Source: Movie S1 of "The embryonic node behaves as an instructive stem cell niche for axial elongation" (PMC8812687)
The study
The authors use grafts of cell groups and single cells, dye fate mapping, live imaging and RNA sequencing in chick embryos. They ask how cells in the node, part of the growth zone that forms the body axis, behave, and whether the node environment influences this.

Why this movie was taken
To follow cells in their normal setting, without grafting. An HH4− embryo was electroporated just lateral to the node with a DsRed plasmid, labelling a mosaic of cells (pseudocoloured green). The whole embryo was cultured and imaged from HH5 to HH9, one image every 10 min, as 3 × 5 tiles (seams visible) with a 20× objective. It was imaged from the dorsal side but is displayed as a mirror image (pseudoventral view). The node is outlined by a white dashed line, with anterior (blue), middle (yellow) and posterior (red) parts labelled. Tracked cells are coloured by their HH5 position: blue, anterior node; red, posterior node. No clock or scale bar is given; stage labels are used.

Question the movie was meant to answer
Where do cells starting in different parts of the node go between HH5 and HH9?

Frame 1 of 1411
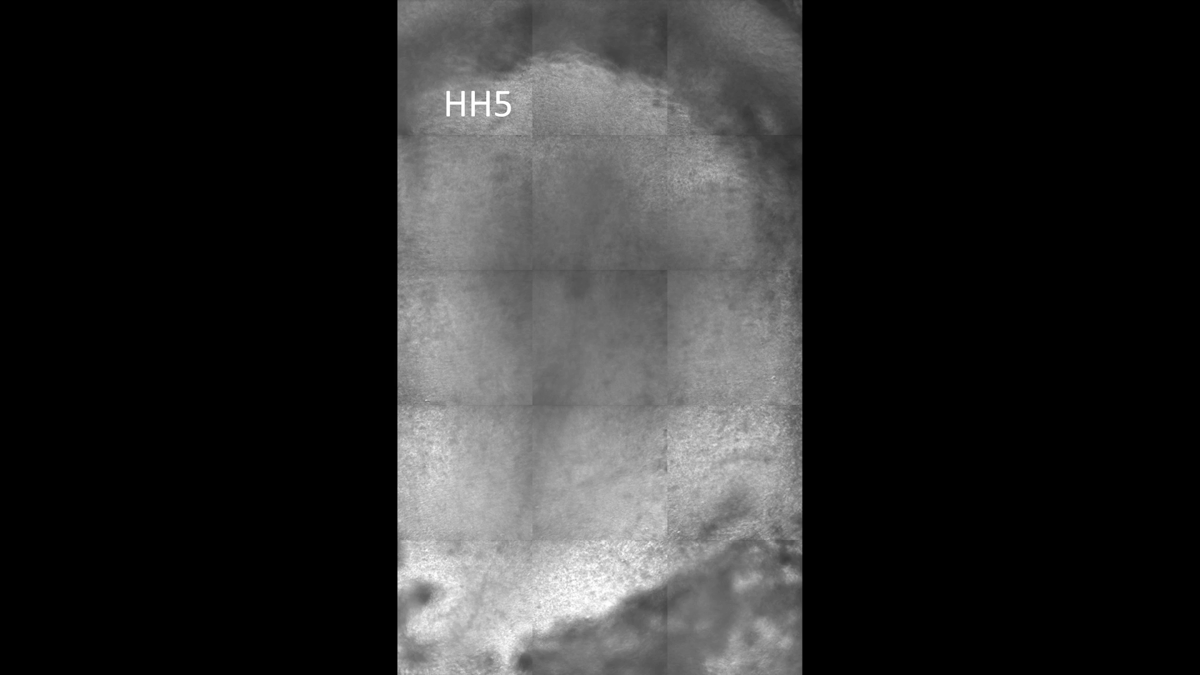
The chick embryo here is a flat, layered disc at the end of gastrulation. Epiblast cells ingress through the primitive streak to form mesoderm and endoderm, and Hensen's node sits at the streak's anterior tip. From earlier fate maps, node cells supply notochord, floor plate, some definitive endoderm and medial somite. From about HH5 the node regresses toward the tail, laying down the midline axis behind it while the neural plate folds and somites form alongside. A cell in the node could therefore leave into these tissues or stay and travel with the node. Mosaic DsRed in cells just lateral to the node at HH4− should let anterior and posterior node cells be followed without the disturbance of grafting.

At HH5 the axis has barely begun to form. The thin, translucent area pellucida is framed by denser, probably yolk-rich area opaca, and a faint dark midline band marks thicker tissue, likely the streak. A small dense spot near its anterior end is probably the node or its pit, with the shaded tissue ahead perhaps head process and early neural plate. No somites or neural folds are visible. Only transmitted-light contrast appears so far, so the labelled cells cannot yet be located.

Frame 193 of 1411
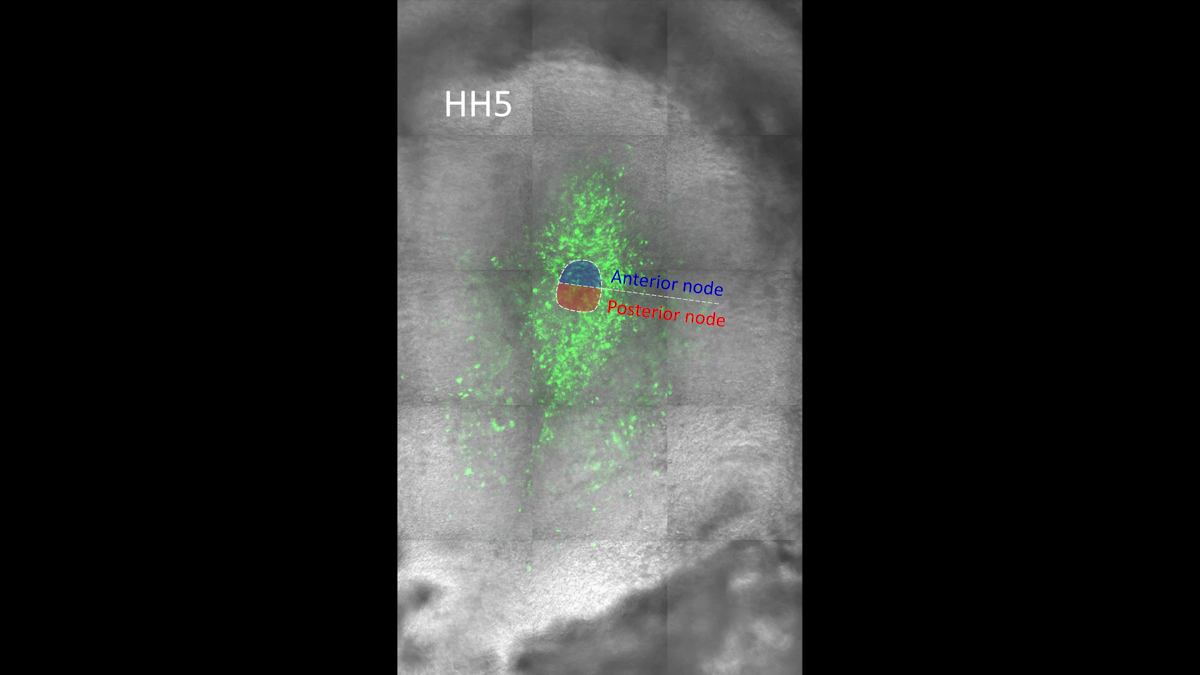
The embryo is still at HH5 and its anatomy has not visibly advanced. The DsRed signal appears because that channel has been added to the display, not because cells have just switched on the plasmid. The outline confirms that the dense spot noted earlier lies in the node, now divided into anterior and posterior halves.

DsRed cells already fill a midline band running from ahead of the node, around it, and back along the anterior streak. Since the plasmid was delivered lateral to the node at HH4−, epiblast cells or their progeny have probably converged on the midline and entered the node region before this point. The labelled cells ahead may be in head process or overlying neural plate; this flat view cannot separate the layers. Sparser cells flanking the streak could be ingressed mesoderm migrating outward, or epiblast labelled in place. Labelled cells surround both halves of the node, so their fates can now be compared.

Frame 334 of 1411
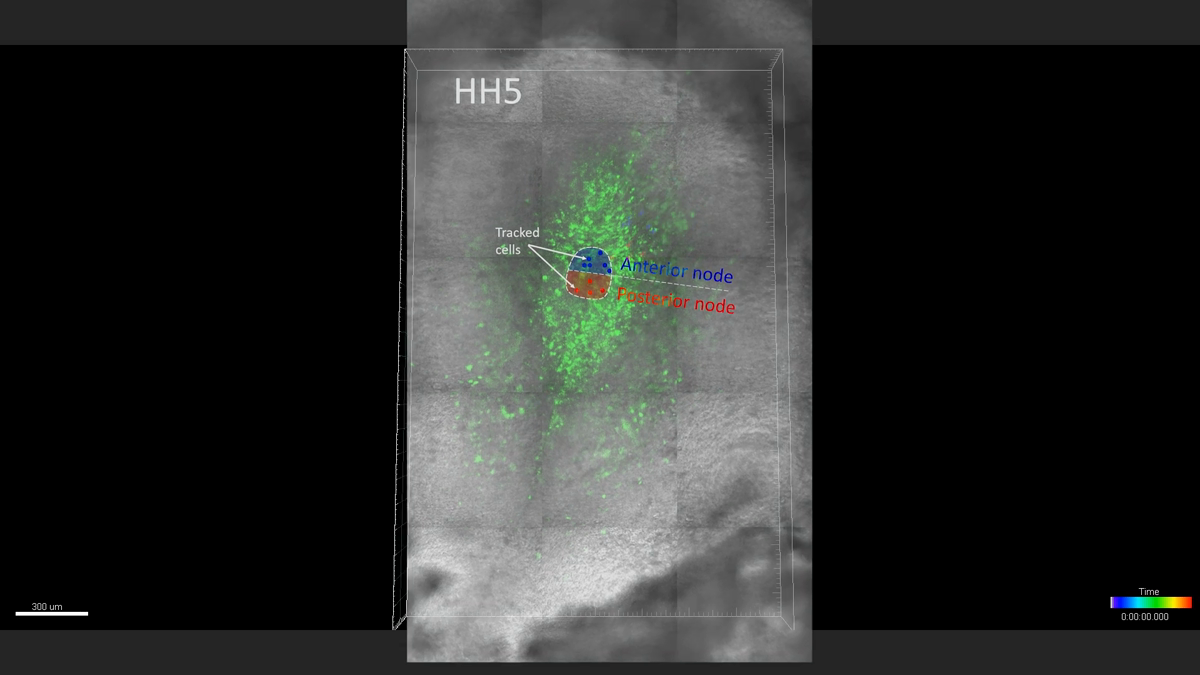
The embryo has not developed over this interval. It is still at HH5, and the clock that now appears reads zero. The apparent extra or shifted labelled cells around the node come from one view fading into another, not from migration or division.

What is new is the starting position of the tracked cells: about six in the anterior node and four in the posterior node, spread across its midline and sides. By the new scale bar the node is only roughly 200 µm across, so the two groups begin as near neighbours, probably exposed to similar node signals. Earlier fate mapping found that contributions to notochord and somite vary with position in the node, and that some cells remain resident as it regresses. If position predicts behaviour here, one group should be left along the axis while the other travels tailward; mixed paths would suggest less fixed roles. With so few cells, this can show tendencies rather than proportions.

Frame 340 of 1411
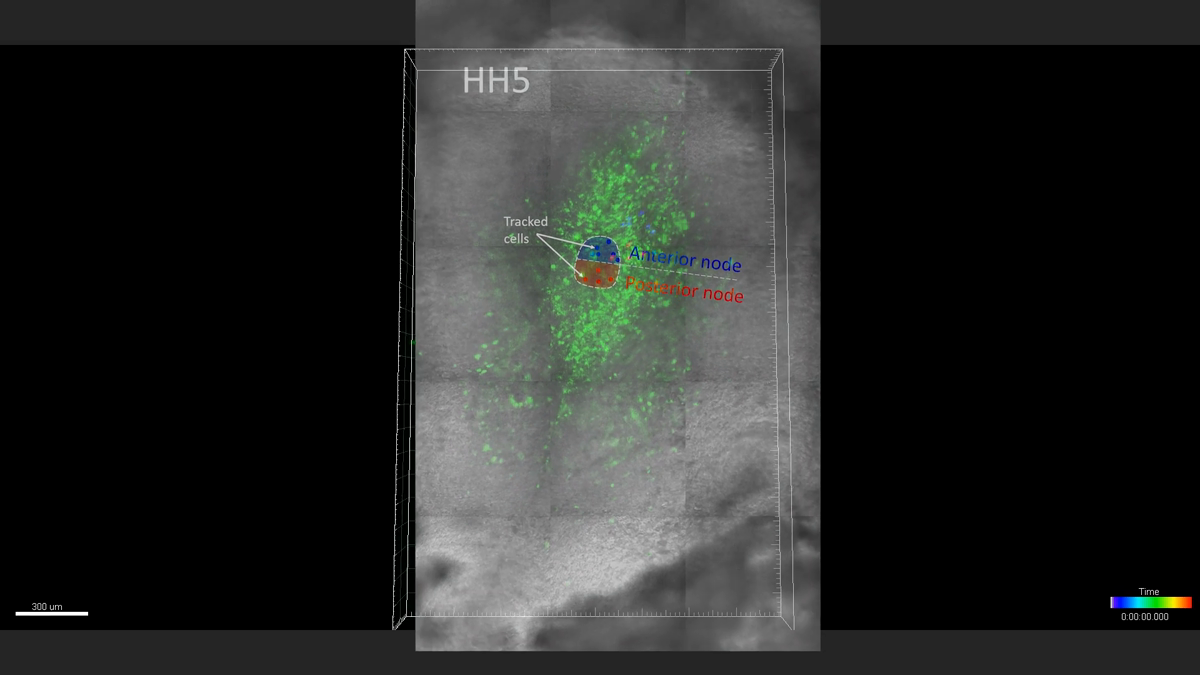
The embryo has not visibly developed over this interval. The clock still reads zero, and the node, its tracked cells and the surrounding tissue shift together with the stage label, so this is a repositioned, blended view rather than node regression. Within the outline, the anterior and posterior tracked cells keep their arrangement. The apparent rearrangement of DsRed cells along the streak comes from the two overlapping views, and gives no evidence of ingression or division.

Faint anterior-type track marks lying ahead and to one side of the node should likewise not be read as cells that have already left for the head process. They were there in the previous frame and probably belong to the underlying view. Both groups therefore still stand at their starting positions, and nothing yet distinguishes cells that will stay with the node from those that will be left along the axis.

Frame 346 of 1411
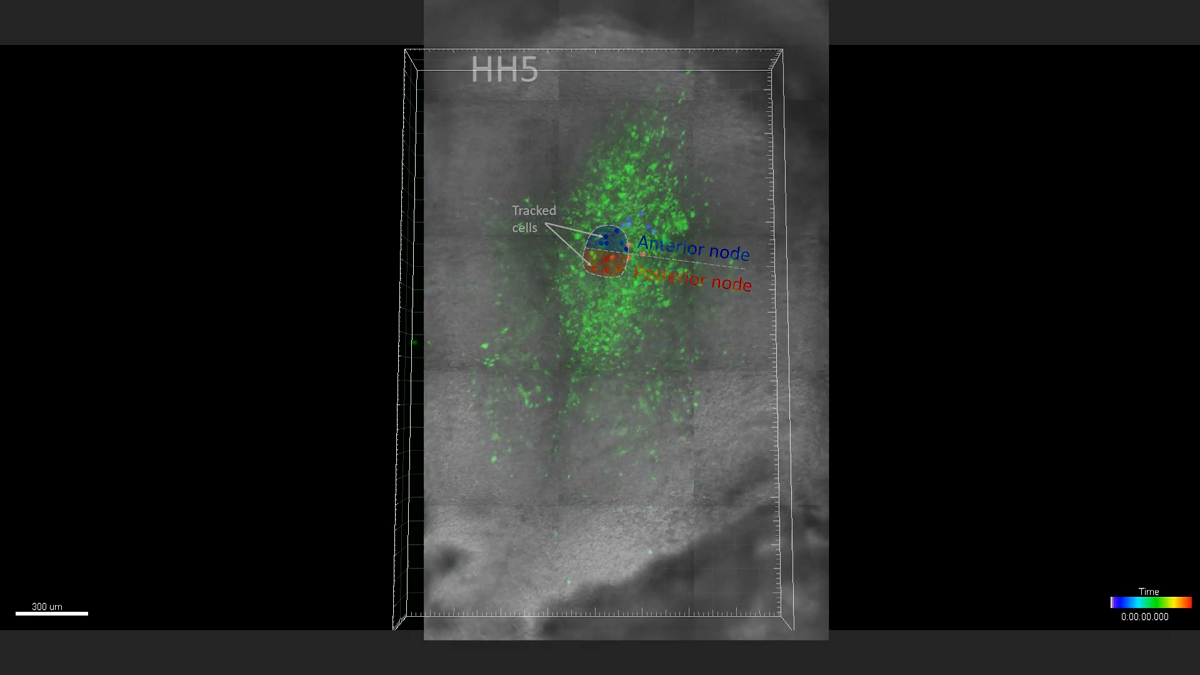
The embryo is still at HH5 and shows no developmental change; the clock remains at zero. The outlined node shifts slightly headward and sideways together with its tracked cells, the surrounding tissue and the stage label. A regressing node would instead move tailward relative to the tissue it leaves behind, so this is still the two views being brought into register.

The faint anterior-type marks ahead of the node stay in place while the outlined node slides toward them, and posterior-type marks now show just behind them. This strengthens the earlier reading: they are probably the same two groups at their starting positions in the underlying view, not cells already entering the head process. The DsRed cells look crisper along the anterior streak because the overlay is fading, with no sign of new expression, ingression or division. Anterior and posterior node cells therefore remain adjacent, with their fates still untested.

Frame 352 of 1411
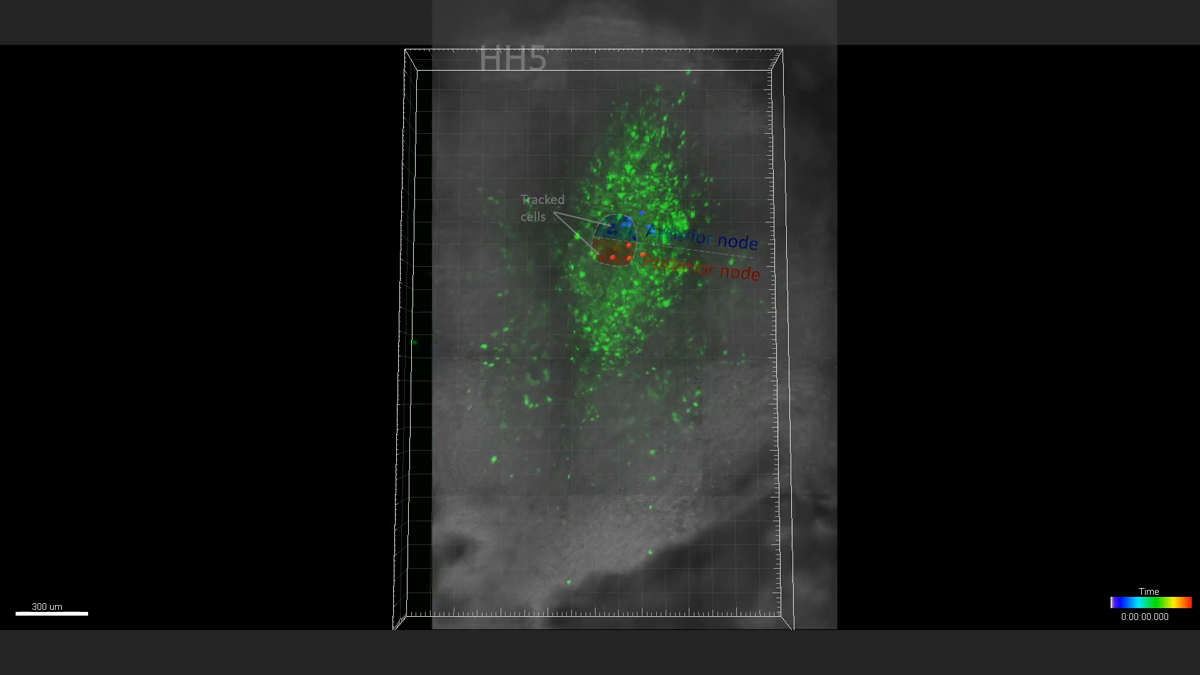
The embryo remains at HH5 with no visible development, and the clock still reads zero. The outlined node keeps sliding while the DsRed cells flanking the streak, and the few isolated ones near the posterior edge, hold their positions. Node regression would carry the node tailward through the tissue, so this is still one view replacing another.

As the annotated view fades, the underlying anterior and posterior node cells become clear as two small neighbouring groups, now almost overlapping the outlined node. This supports the earlier reading that the marks ahead of the node were these same cells at their starting positions, not cells leaving for the head process. The groups do not touch: about 55 µm of tissue along the axis lies between them, but no tissue boundary is visible there. Whether they separate further therefore depends on how close neighbours behave as the axis extends, which remains untested.

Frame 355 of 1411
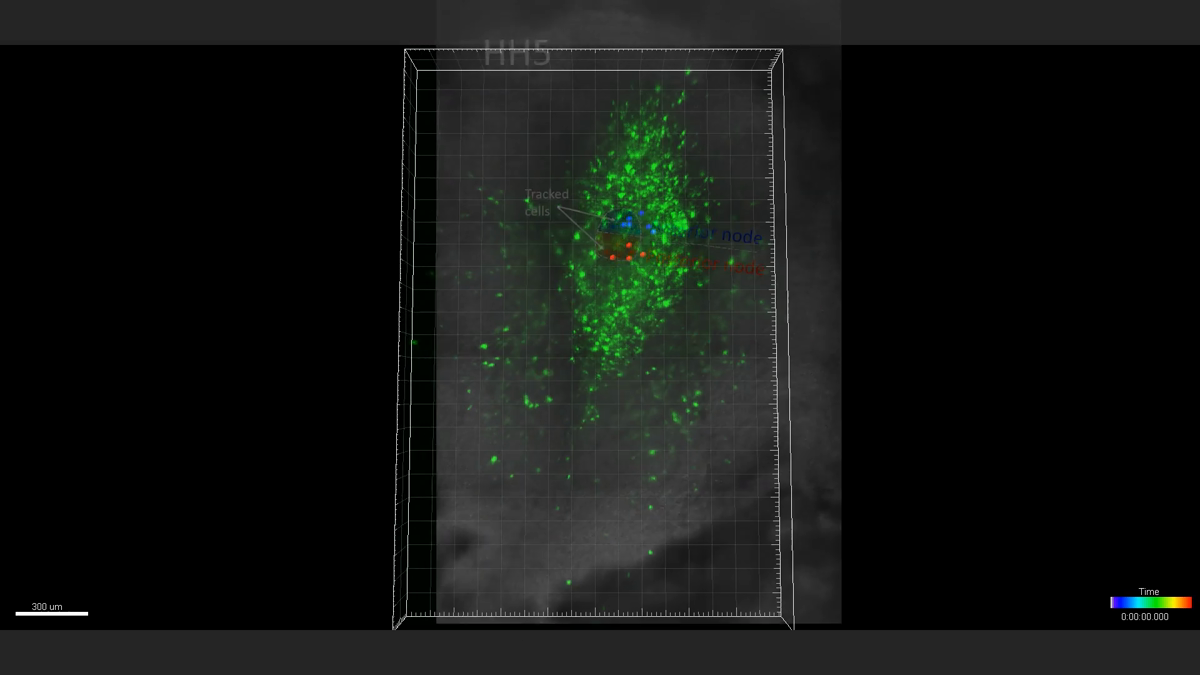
The embryo is still at HH5 with the clock at zero, and no cell has moved. The labelled cells in the midline band, the scattered ones beside the streak and the few near the posterior margin of the area pellucida all keep their places while the annotated view fades over them. The dimming of the surrounding tissue comes from this fade and does not mean that tissue has thinned or cleared.

The anterior and posterior tracked cells also stay fixed in the underlying view, with the posterior group lying just tailward of the anterior one. This confirms that they are the starting populations, still close neighbours. Both lie in a patch with few bright DsRed cells, within a band that is densely labelled ahead of and behind it. Labelled neighbours could therefore later show whether a tracked cell moves on its own or is carried with the tissue, although few lie right beside it. Neither regression nor separation has begun.

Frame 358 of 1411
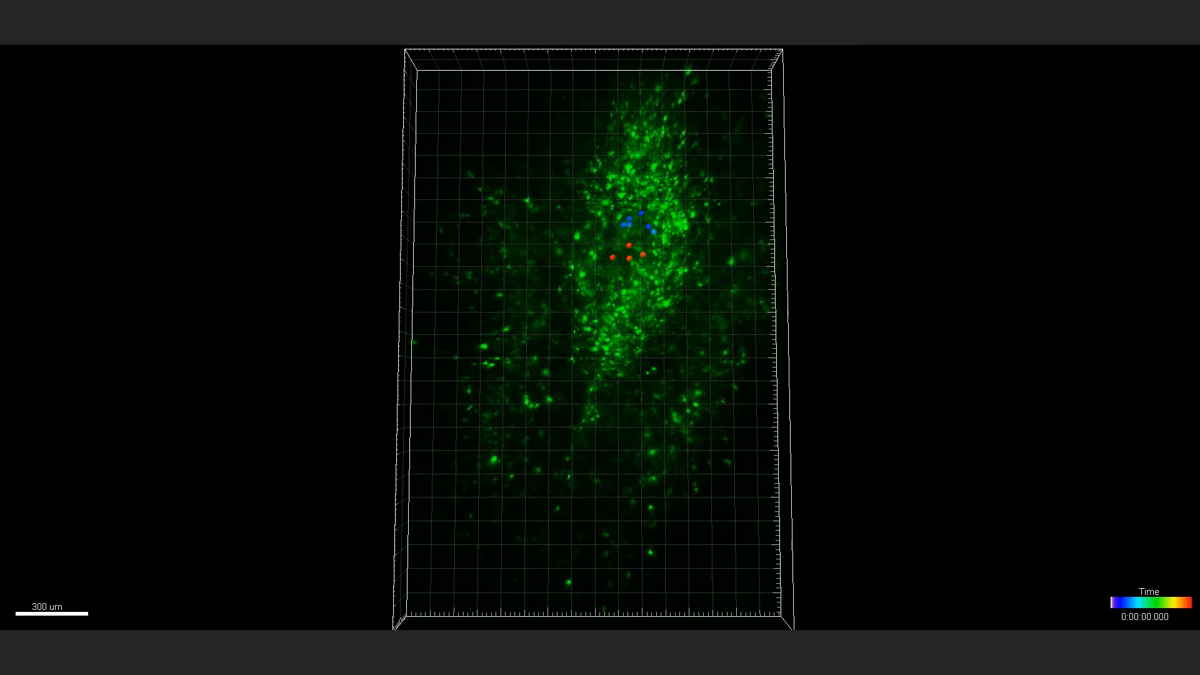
The embryo is still at HH5 with the clock at zero, and the tracked and brightest DsRed cells hold their positions. Losing the transmitted-light overlay exposes dimmer labelled cells that were already there, spread widely on both sides of the streak. Some are probably mesoderm that has ingressed and migrated outward, dim because they lie deeper or carry less plasmid, but lateral epiblast labelled in place remains possible.

The anterior and posterior tracked cells are now unobscured: they are separated by about 55 µm along the axis, and the nearest pair is about 80 µm apart. Labelled cells are sparse around them but dense ahead of the node, behind it and along one flank, with fewer on the other. This would fit plasmid delivered lateral to the node, probably unevenly, with only some labelled cells inside it by HH5. The tracked cells therefore have labelled neighbours, mainly on one side, against which later movement can be judged.

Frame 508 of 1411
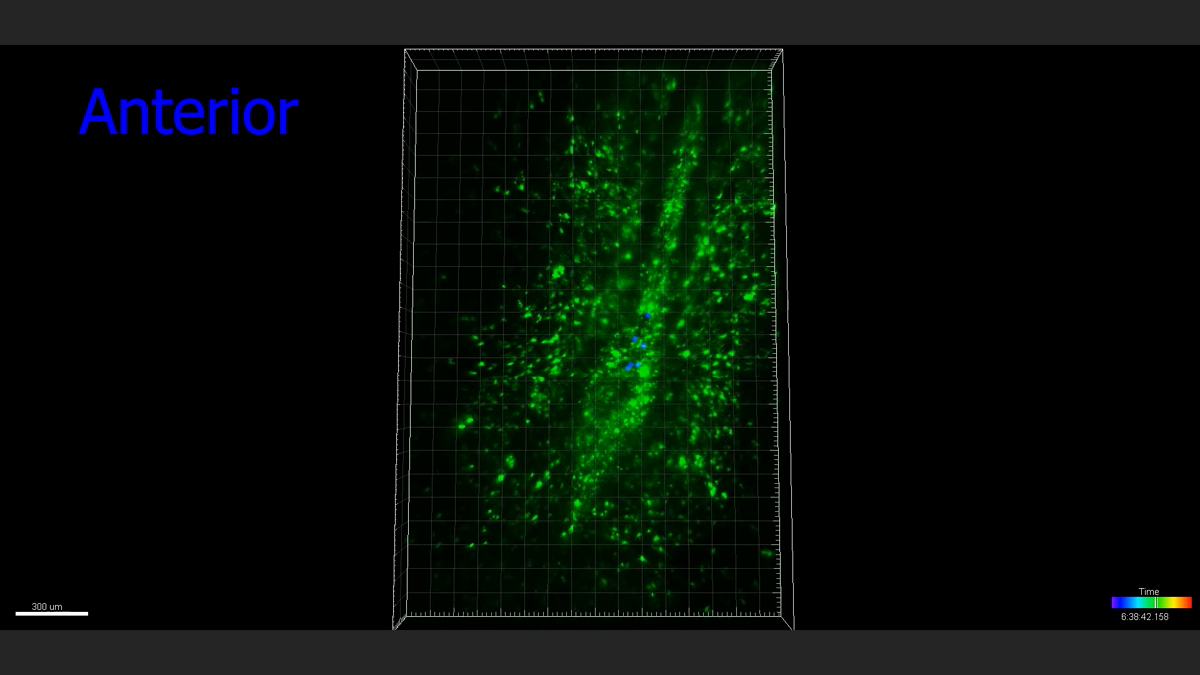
Over about 6.6 hours by the clock, the node begins to regress and the axis elongates. The anterior node cells travel roughly 400–600 µm tailward, on average about 75 µm per hour, with the most headward slowest (about 60–75) and the most tailward fastest (about 70–100). They do not move as a fixed block: the group narrows and roughly triples in length, with one cell now trailing at the base of the thin midline strip while the others remain closer to the presumed node. This cell may be starting to be left in notochord or floor plate, although lagging alone does not prove exit.

The broad DsRed domain ahead of the node narrows from about 300 to 90 µm and becomes a midline rod, consistent with convergent extension of notochord and floor plate as cells intercalate. About twice as many labelled cells become detectable on both sides, separated from the anterior rod by darker strips. Many are probably ingressed mesoderm, but brighter DsRed also reveals more cells, and division cannot be judged. Most of those flanking the midline drift headward, typically 20–40 µm per hour, opposite to the node, rather than spreading evenly outward. Posterior tracks are only hidden here, so the two groups cannot yet be compared.

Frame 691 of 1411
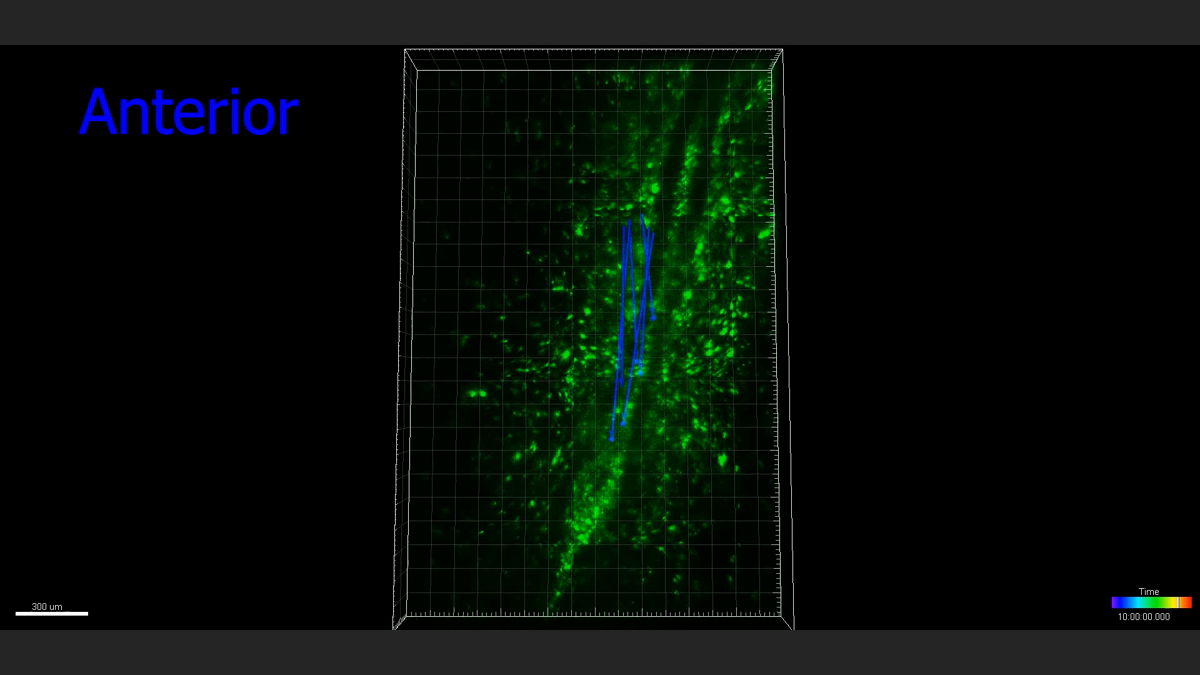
Anterior node cells now part ways: some are left along the new midline while others keep moving toward the tail. The trailing cell, flagged earlier as a possible leaver, stops by about 7.5 h and then drifts slightly headward, two others slow by about 8–9 h, and the two leading cells move another 250–300 µm tailward in about 3.4 hours. These five now stretch over about 500 µm, more than twice the group's previous length, in single or paired file. Those left behind have probably entered notochord or floor plate, which this view cannot separate. The leading pair lies just ahead of the dense DsRed domain, probably node and anterior streak, so it may remain resident or be just leaving.

The sixth cell's track ends at about 7.6 h, while it was beside the leading pair. Its line therefore stops where the cell was last followed, and its 10 h position is unknown; the lines join start to end and are not routes.

The dense domain narrows as it shifts tailward, consistent with convergence. Most flanking cells drift headward at about 20–50 µm per hour, and the anterior midline rod moves the same way. The axis thus lengthens in both directions, as described from other work, where the cranial end moves opposite to the regressing node (PMC13192143).

